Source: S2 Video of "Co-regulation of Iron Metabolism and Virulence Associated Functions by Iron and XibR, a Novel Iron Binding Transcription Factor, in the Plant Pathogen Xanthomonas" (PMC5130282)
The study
The authors compare wild-type Xanthomonas campestris pv. campestris (strain 8004) with mutants lacking XibR, a regulator of the NtrC family, and grow them with different amounts of iron to study iron metabolism, motility and virulence.

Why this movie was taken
Swim plates were hard to use for comparing iron levels because the iron chelator affects growth, so single cells were filmed instead. These are wild-type cells grown to mid-exponential phase in low-iron medium (PS + 100 µM 2,2′-dipyridyl, the chelator), stained with Syto9 (a green nucleic acid stain) and placed in a glass-bottom chamber of low-iron PS medium with 0.3% agar. Companion movies show PS alone and chelator plus FeSO4. Single panel, epifluorescence, 100X oil objective. The caption gives 300 ms between frames and 4 min in total, but the file's 250 frames would then cover only about 75 s, so real timing is uncertain. No clock or scale bar is visible.

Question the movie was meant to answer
How do individual wild-type cells behave in low-iron medium, do they move, and how fast?

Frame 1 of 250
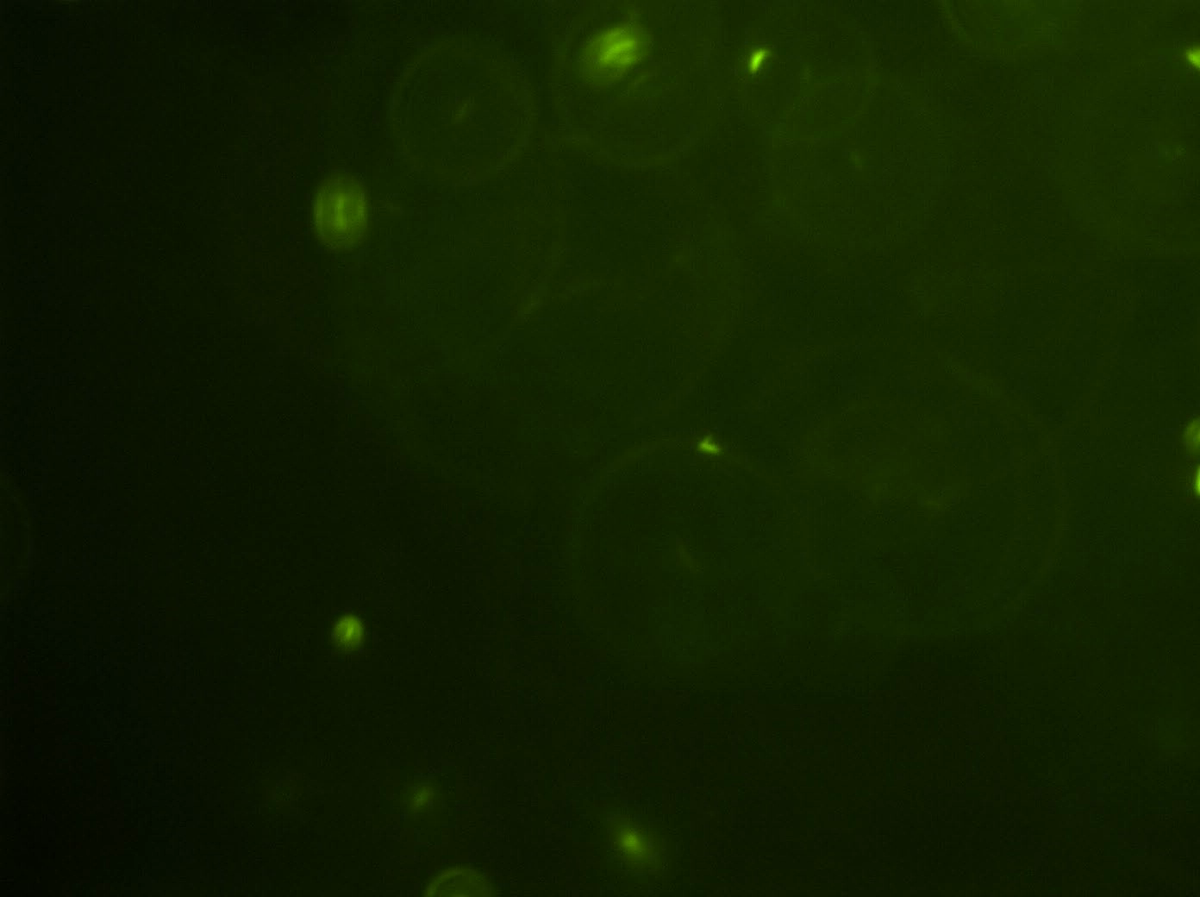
Wild-type *Xanthomonas campestris* pv. *campestris* cells, small rods that normally swim with a single polar flagellum, are suspended here in medium whose iron is held back by 2,2′-dipyridyl. An ion-driven motor turns the flagellum, and 0.3% agar forms a loose, water-filled mesh through which such cells can usually swim. Iron is needed for respiratory enzymes, so scarcity could drain the energy supply for the motor; it can also act as a signal, read through regulators such as XibR, that changes whether cells build and use flagella. The movie asks which outcome prevails in wild-type cells: swimming or staying put.

At the start the cells are sparse and mostly single, spread through the depth of the gel. A few short, sharp rods lie near the focal plane, one of them bent or V-shaped, possibly a dividing cell or two touching cells. The wide discs and rings are cells above or below focus, not swollen cells or capsules. Syto9 marks nucleic acid, so it locates cell bodies but shows neither flagella nor, used alone, viability. One frame cannot separate swimmers from cells that are drifting, jiggling by Brownian motion or attached; displacement over the coming frames must decide.

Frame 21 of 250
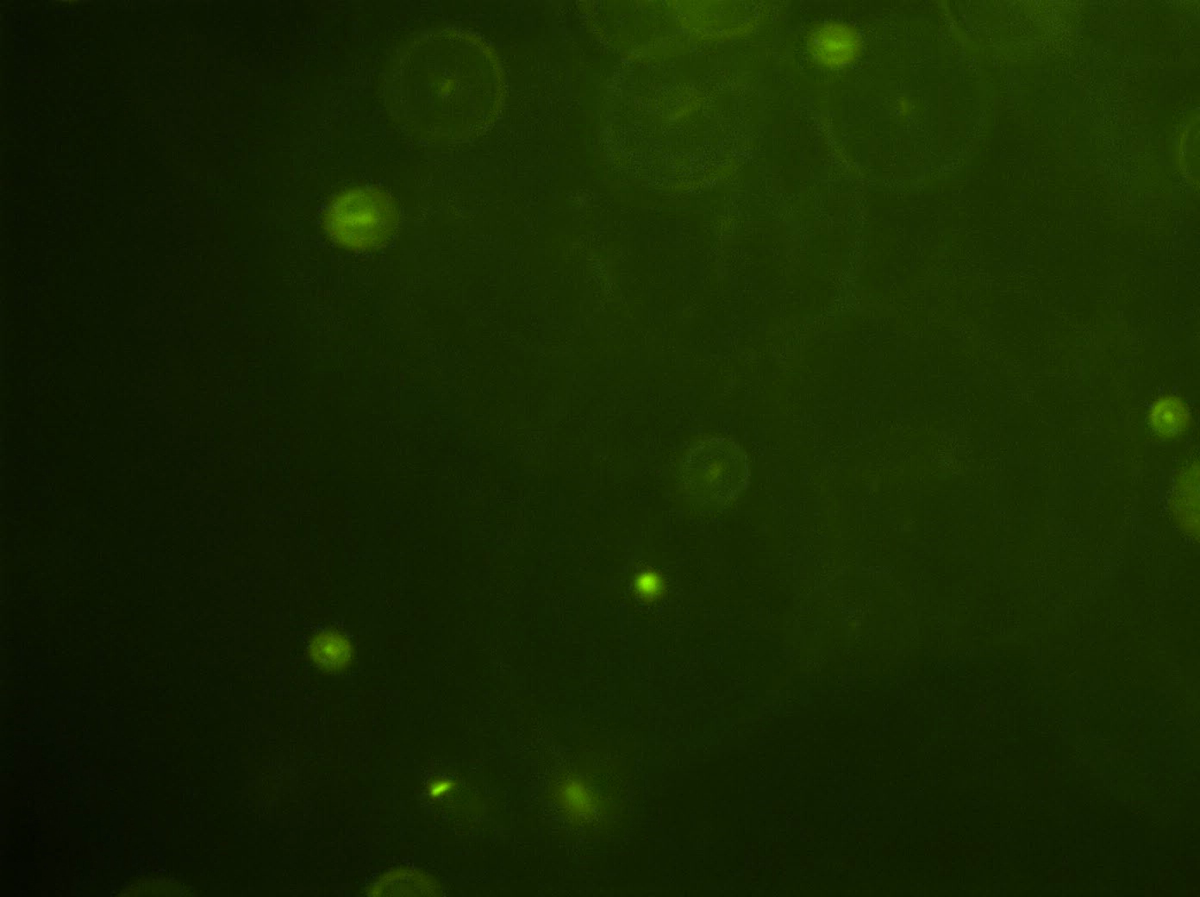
Most cells that can be followed are being jostled by thermal motion rather than driving themselves forward. The cell on the far side, below the large rotating one, wanders a few body lengths, doubles back and ends near where it began. The large one above it turns through many orientations while shifting less than about a body length. Neighbours move in different directions, so a shared flow alone does not explain this. Water collisions both displace and rotate such small rods, and the agar mesh probably leaves them room to do so. They also drift through depth: one central cell sharpens into focus while another blurs out.

One rod near the bottom shows two end-to-end segments, probably a dividing pair, and pivots as it drifts. The earlier V-shaped cell later looks like a single rod, perhaps first caught while turning.

No sustained run is visible, although a fast swimmer could be missed between the moments compared. Weak or stalled flagella, or none at all, remain possible; low iron cannot yet be blamed without the companion movies.

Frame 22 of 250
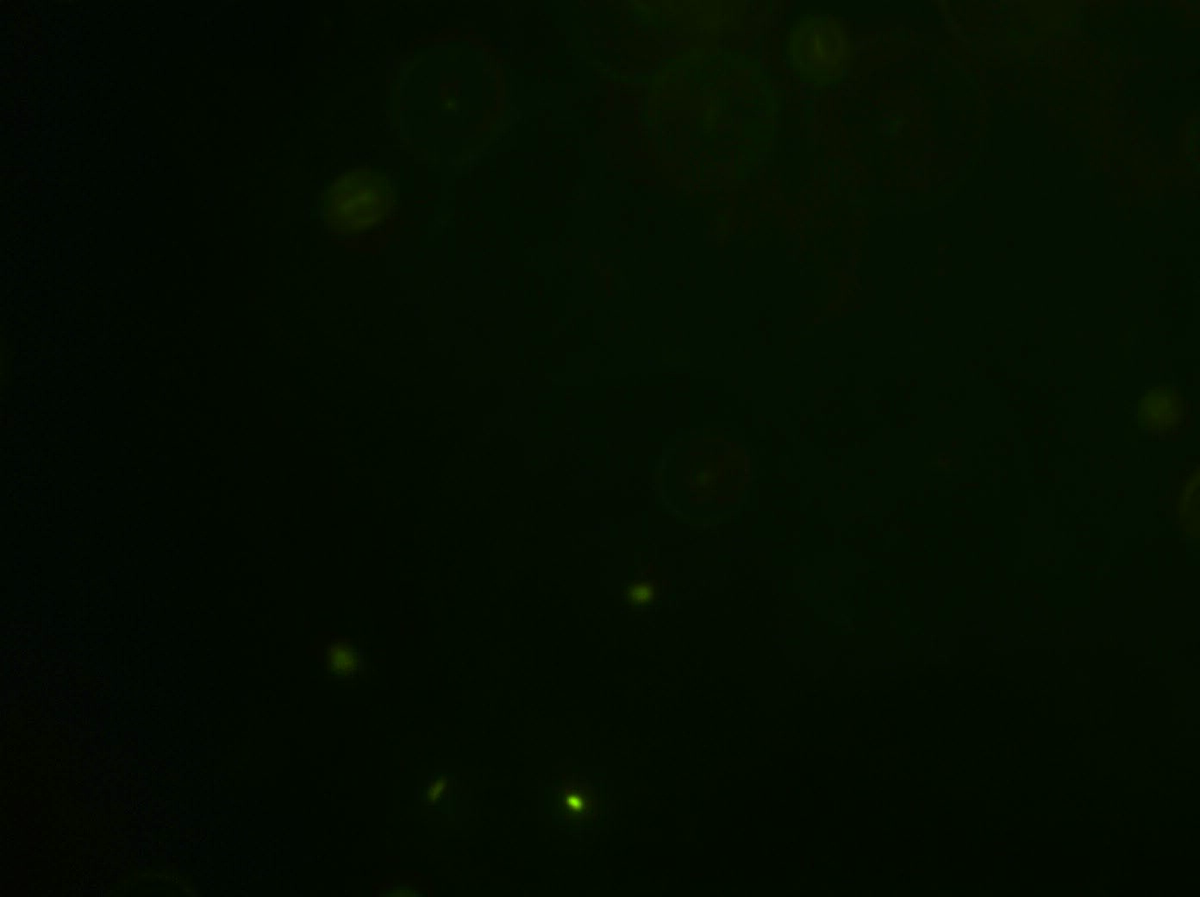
The cells keep diffusing without swimming. These two consecutive frames make that reading stronger, because each clearly visible cell has a counterpart nearby, shifted by less than about one body length, and neighbours move in different directions. The small rod near the bottom stays almost in place but turns by roughly 30 to 40 degrees, and the blurred cell beside it sharpens as it comes into the focal plane. For a rod of this size, thermal collisions could produce such steps and turns in a fraction of a second to a second. A flagellated cell at typical bacterial swimming speeds would usually cover several body lengths, although motion along the depth axis is harder to exclude.

The sudden dimming affects cells and background together, so it probably reflects a change in illumination or exposure, not loss of nucleic acid, cell death or a response to iron shortage. The cause of the missing propulsion remains unresolved.

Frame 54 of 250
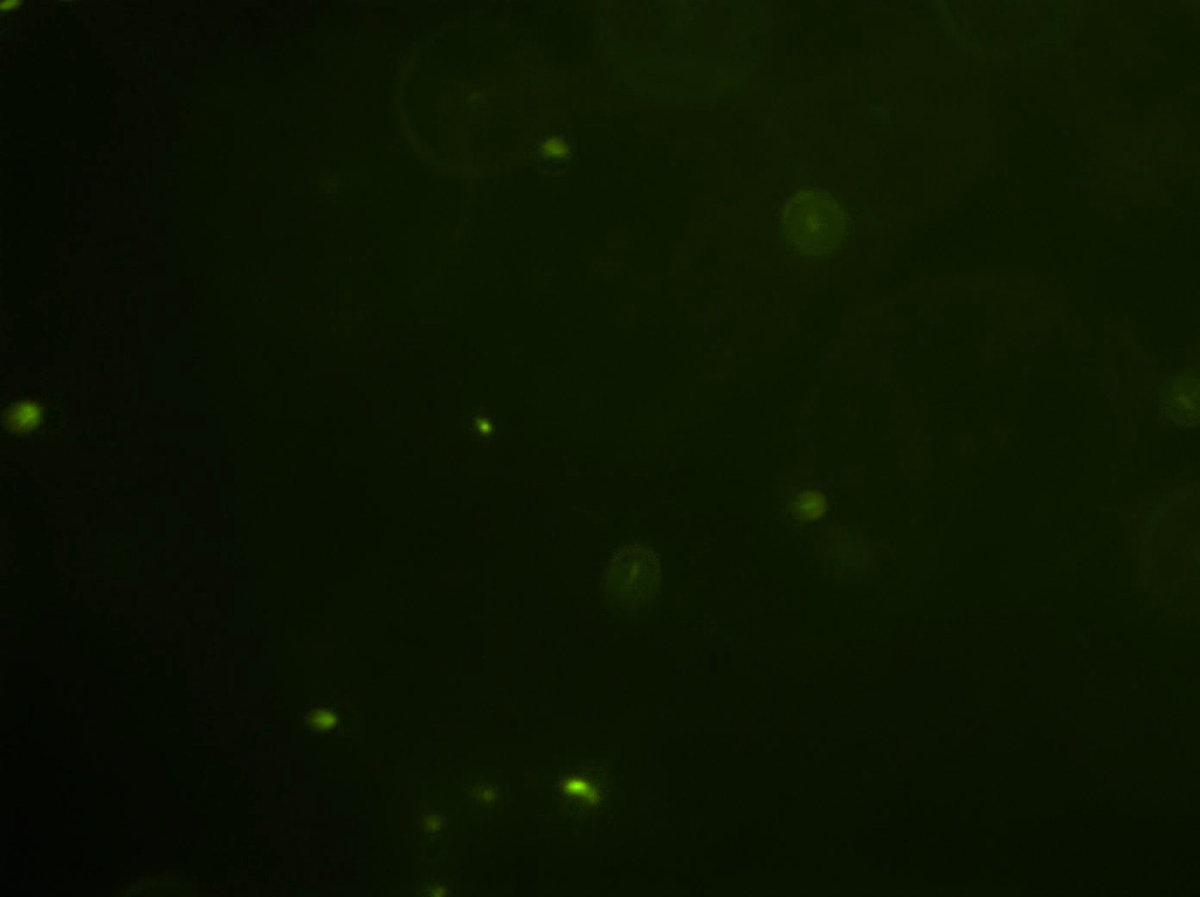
The cells are still diffusing rather than swimming. The most telling is the bright rod near the bottom, which swings from end-on to side-on and tips up and down, yet its centre stays within about half its length, while its neighbours wander further. Such a rod may be snagged in the agar or stuck to the glass at one point, although a longer cell also diffuses more slowly. When it lies flat it looks bent with a narrow waist, consistent with an unseparated dividing pair.

The small cell to its left moves out of focus, returns and ends close to its starting place, as a random walk predicts. Other cells appear by sharpening gradually into focus, not by darting in. One cell in the upper part shifts several body lengths in a fairly constant direction, but slowly and with shrinking steps, so weak drift or chance fits better than flagellar propulsion.

Brightness has recovered in cells and background together, supporting an illumination cause for the earlier dimming.

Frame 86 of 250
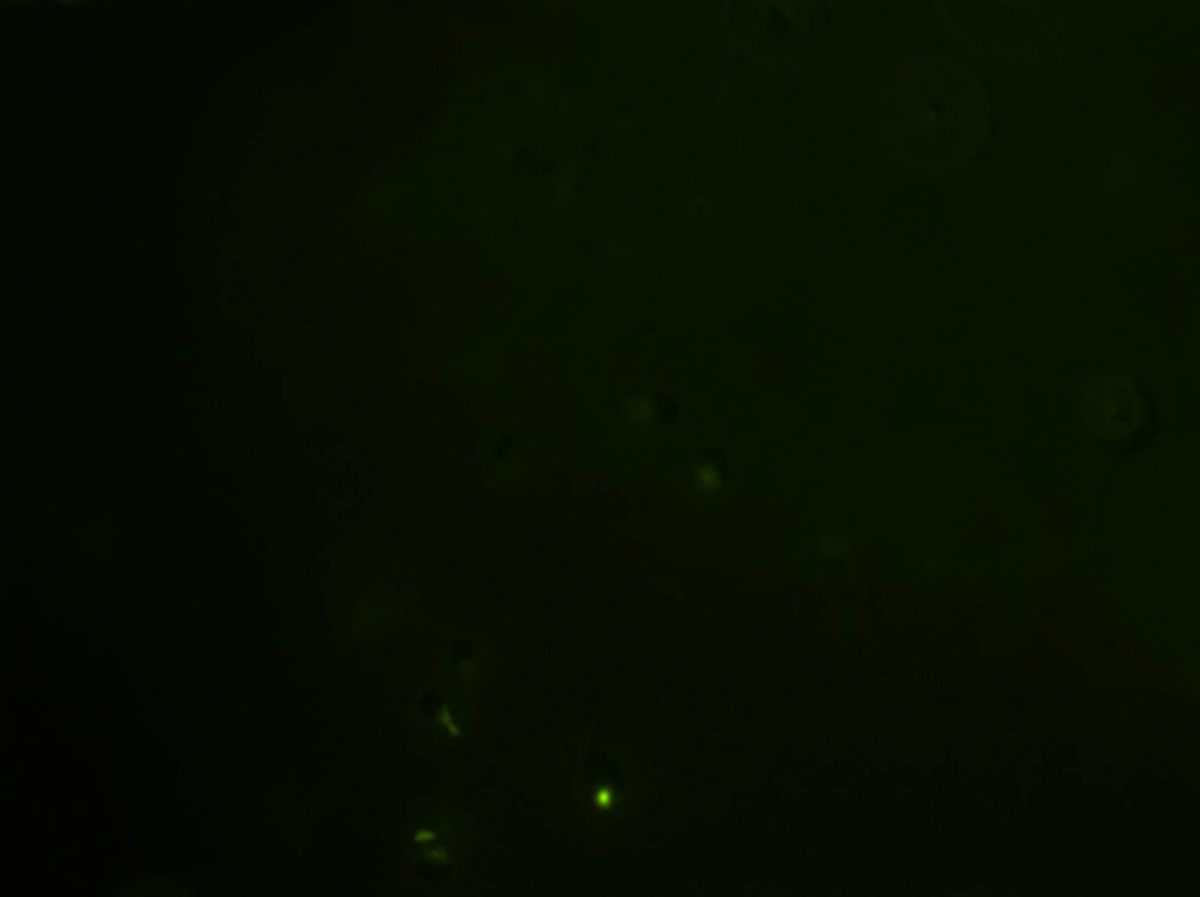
The cells remain non-swimming over this longer stretch, and most paths still look like random walks. The small central cell wanders two or three body lengths and repeatedly doubles back. One cell beside it is the exception. Between frames 54 and 76 it travels about twelve body lengths in a fairly constant direction, including one step of two to three lengths between frames 71 and 72, then turns and comes part of the way back. At the stated 300 ms per frame this averages just under two body lengths per second, still far slower than typical flagellar swimming. Its neighbours do not move with it, so a flow shared by the field does not explain it; a chance run of thermal steps, local drift at its depth or a weak push all remain possible. The cell below shifts four or five body lengths while passing through focus.

The long rod again turns through nearly every orientation, ending almost end-on, while its centre stays within about half its length. Turning this freely while barely travelling strengthens the case for a single-point tether, but its irregular tipping favours thermal pivoting over spinning by a motor. When upright, it shows two segments with a dimmer waist, supporting a dividing pair.

Cells and background dim together again, so illumination remains the likeliest cause; the dark spots are probably compression remnants of earlier cell positions.

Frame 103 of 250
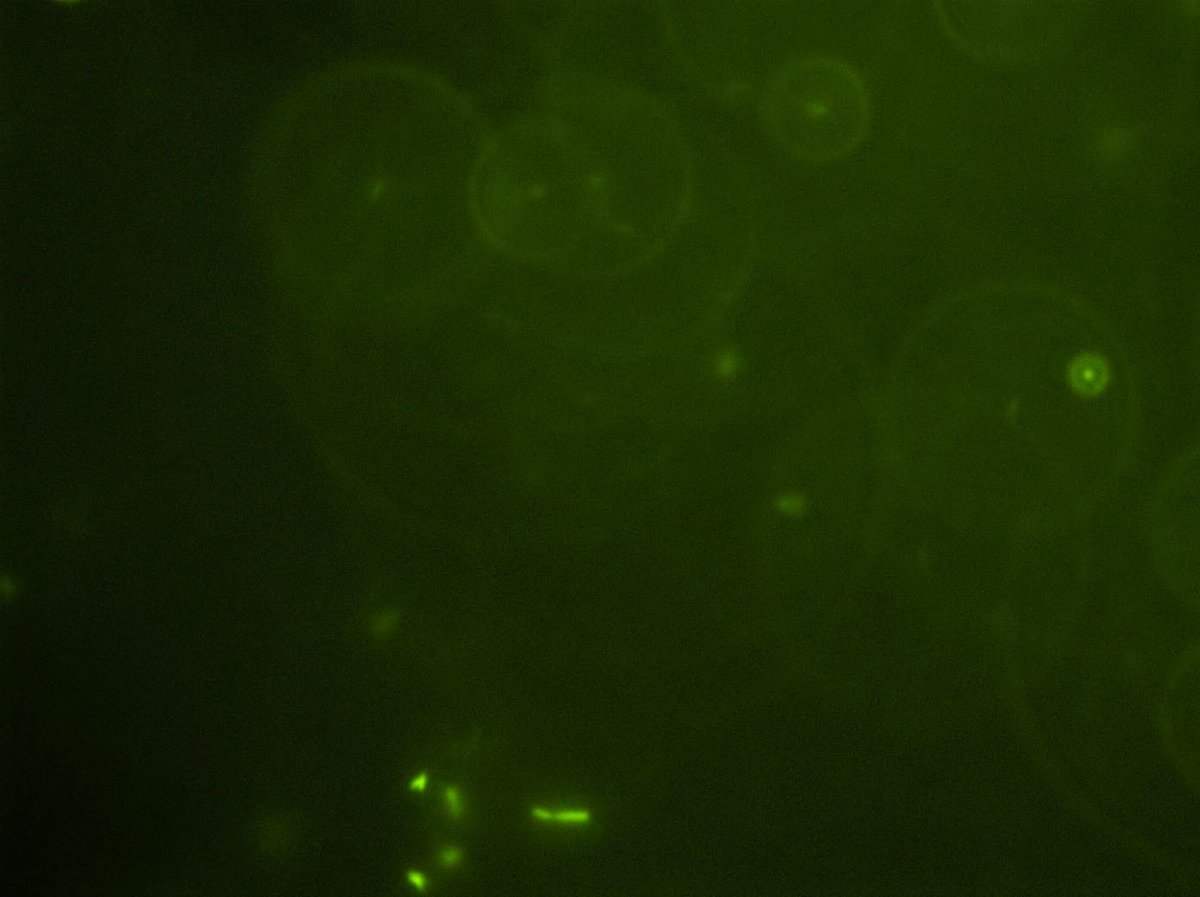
The cells still diffuse without flagella-driven runs. The central cell makes the largest traceable move, about four body lengths, but it sidesteps, slows and briefly reverses. At 300 ms per frame that averages below one body length per second, slower than the long drift before frame 76. The lower-left cells shift mostly the opposite way and pass close enough to one another that their identities become uncertain, while the cell at the far side shifts one or two lengths, then hovers as it moves through focus. A single shared flow does not explain this mixture.

The long rod keeps tumbling, but its centre has now shifted by roughly three quarters of its length, mostly late in the interval, and no one part of the cell stays fixed. This weakens my single-point tether idea; slow diffusion of a long, probably dividing cell, perhaps hindered by agar, fits better.

Brighter illumination reveals more out-of-focus cells, so their appearance is not growth. Whether flagella are absent or merely inactive remains unseen.

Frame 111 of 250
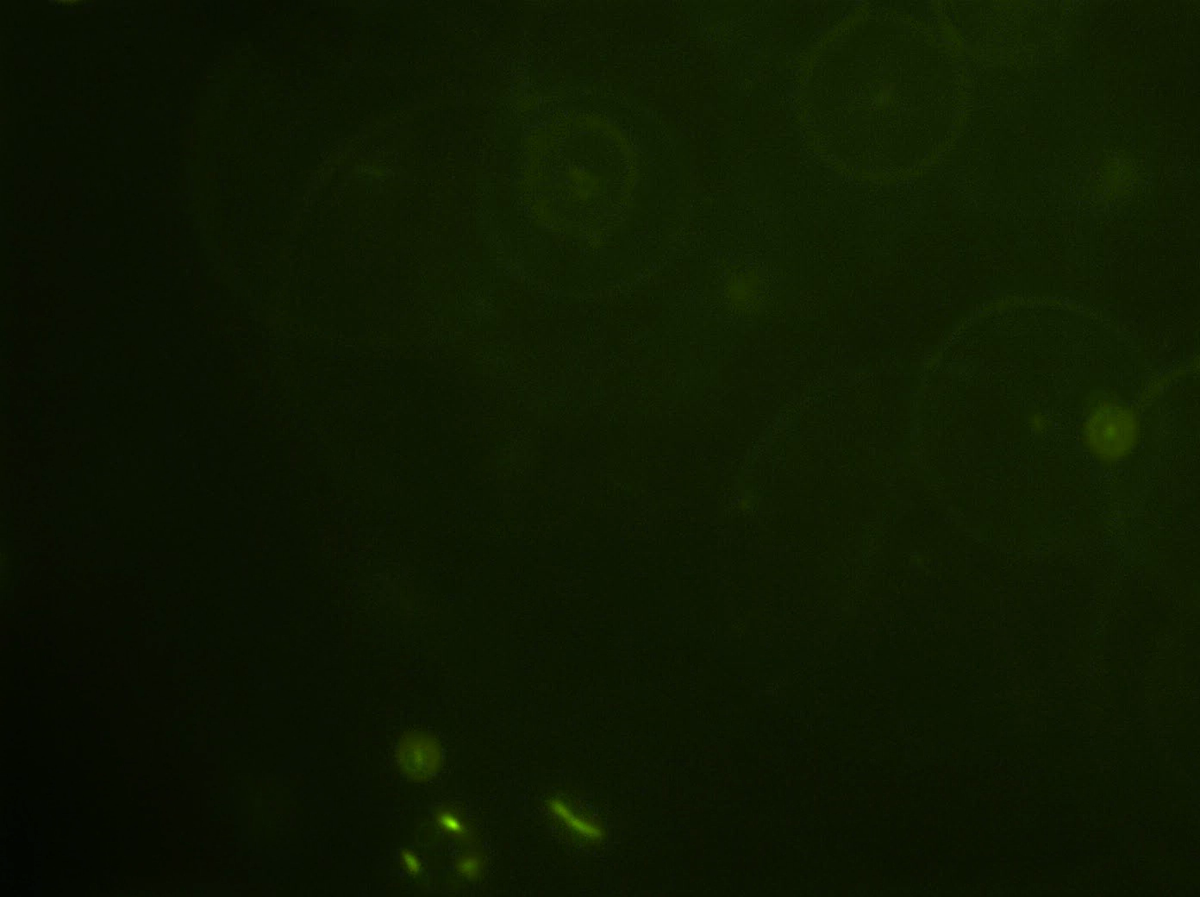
The cells remain dispersed by diffusion, with no flagella-driven run. Neighbours part in different directions: the upper central cell wanders about three body lengths while blurring out of focus, the cell below it drifts sideways and then stalls, and the cell on the far side moves about two lengths the other way, hesitating en route. At 300 ms per frame the fastest of these averages roughly one body length per second, slower than the long drift before frame 76 and far below typical flagellar swimming. In the lower-left group, one cell backs up, pauses and then leaves focus, while the others barely travel.

The long rod swings steeply and then partly back, with its centre ending only about a fifth of its length away. That reversal suits thermal rotation better than steady motor-driven turning. Two segments show again when it lies flat, and it now looks gently bent, probably two daughter cells still joined.

Fading again affects cells and background together, so it gives no sign that low iron is harming the cells.

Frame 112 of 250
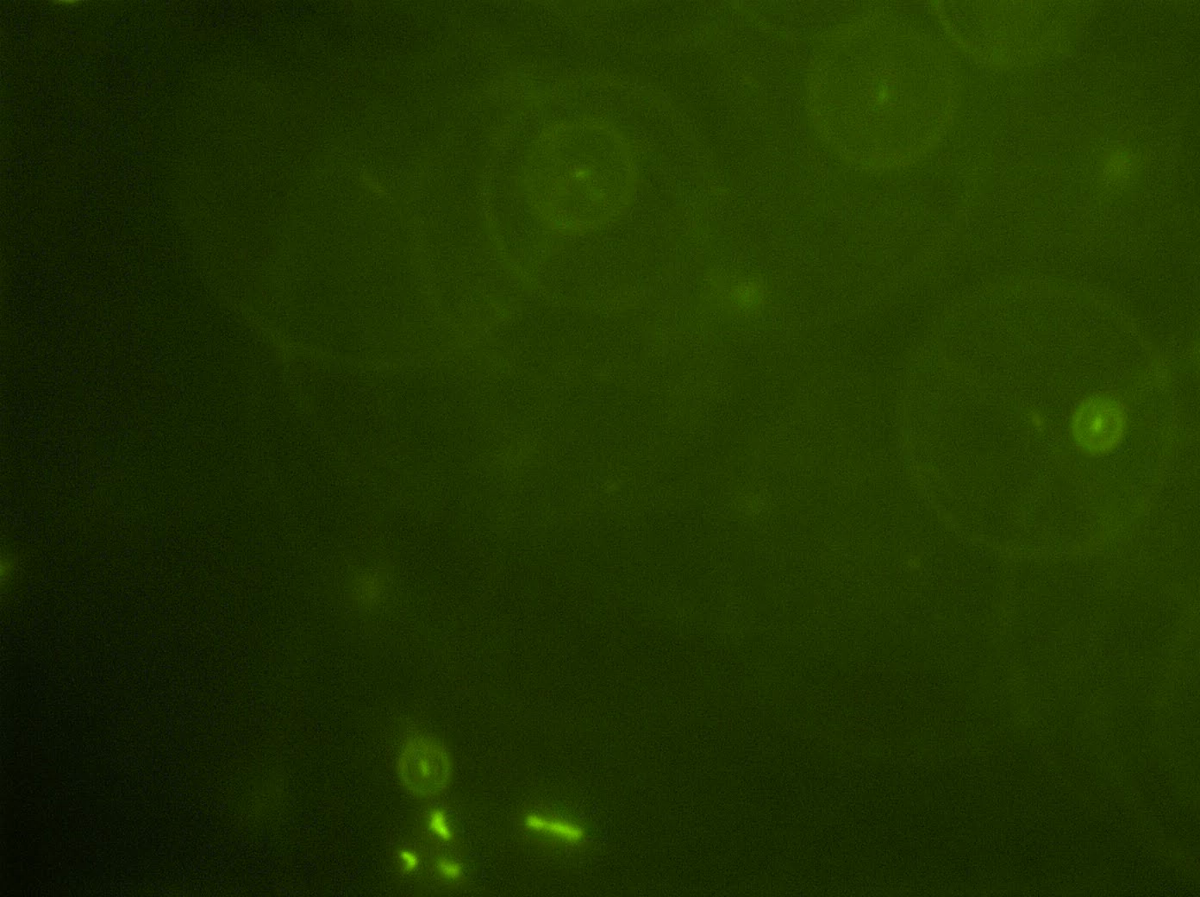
The cells take another small diffusive step, with no flagella-driven run. In one frame interval the short rods in the lower-left group shift by no more than about one body length, and their neighbour just above moves the other way. The long rod slips sideways by about a third of its length and swings toward horizontal. That single step exceeds its net shift over the previous several frames, as expected when random steps partly cancel.

Two of the short rods now look V- or Y-shaped at the same moment. Stiff-walled cells would not bend so quickly, so they were probably turning while the image was being collected, blending two orientations. This supports reading the opening V-shaped cell as a turning rod. It also means the long rod's kink should be trusted less, although its recurring two segments still suit a dividing pair.

Cells and background brighten together, so the hazy cells now visible need not have just arrived.

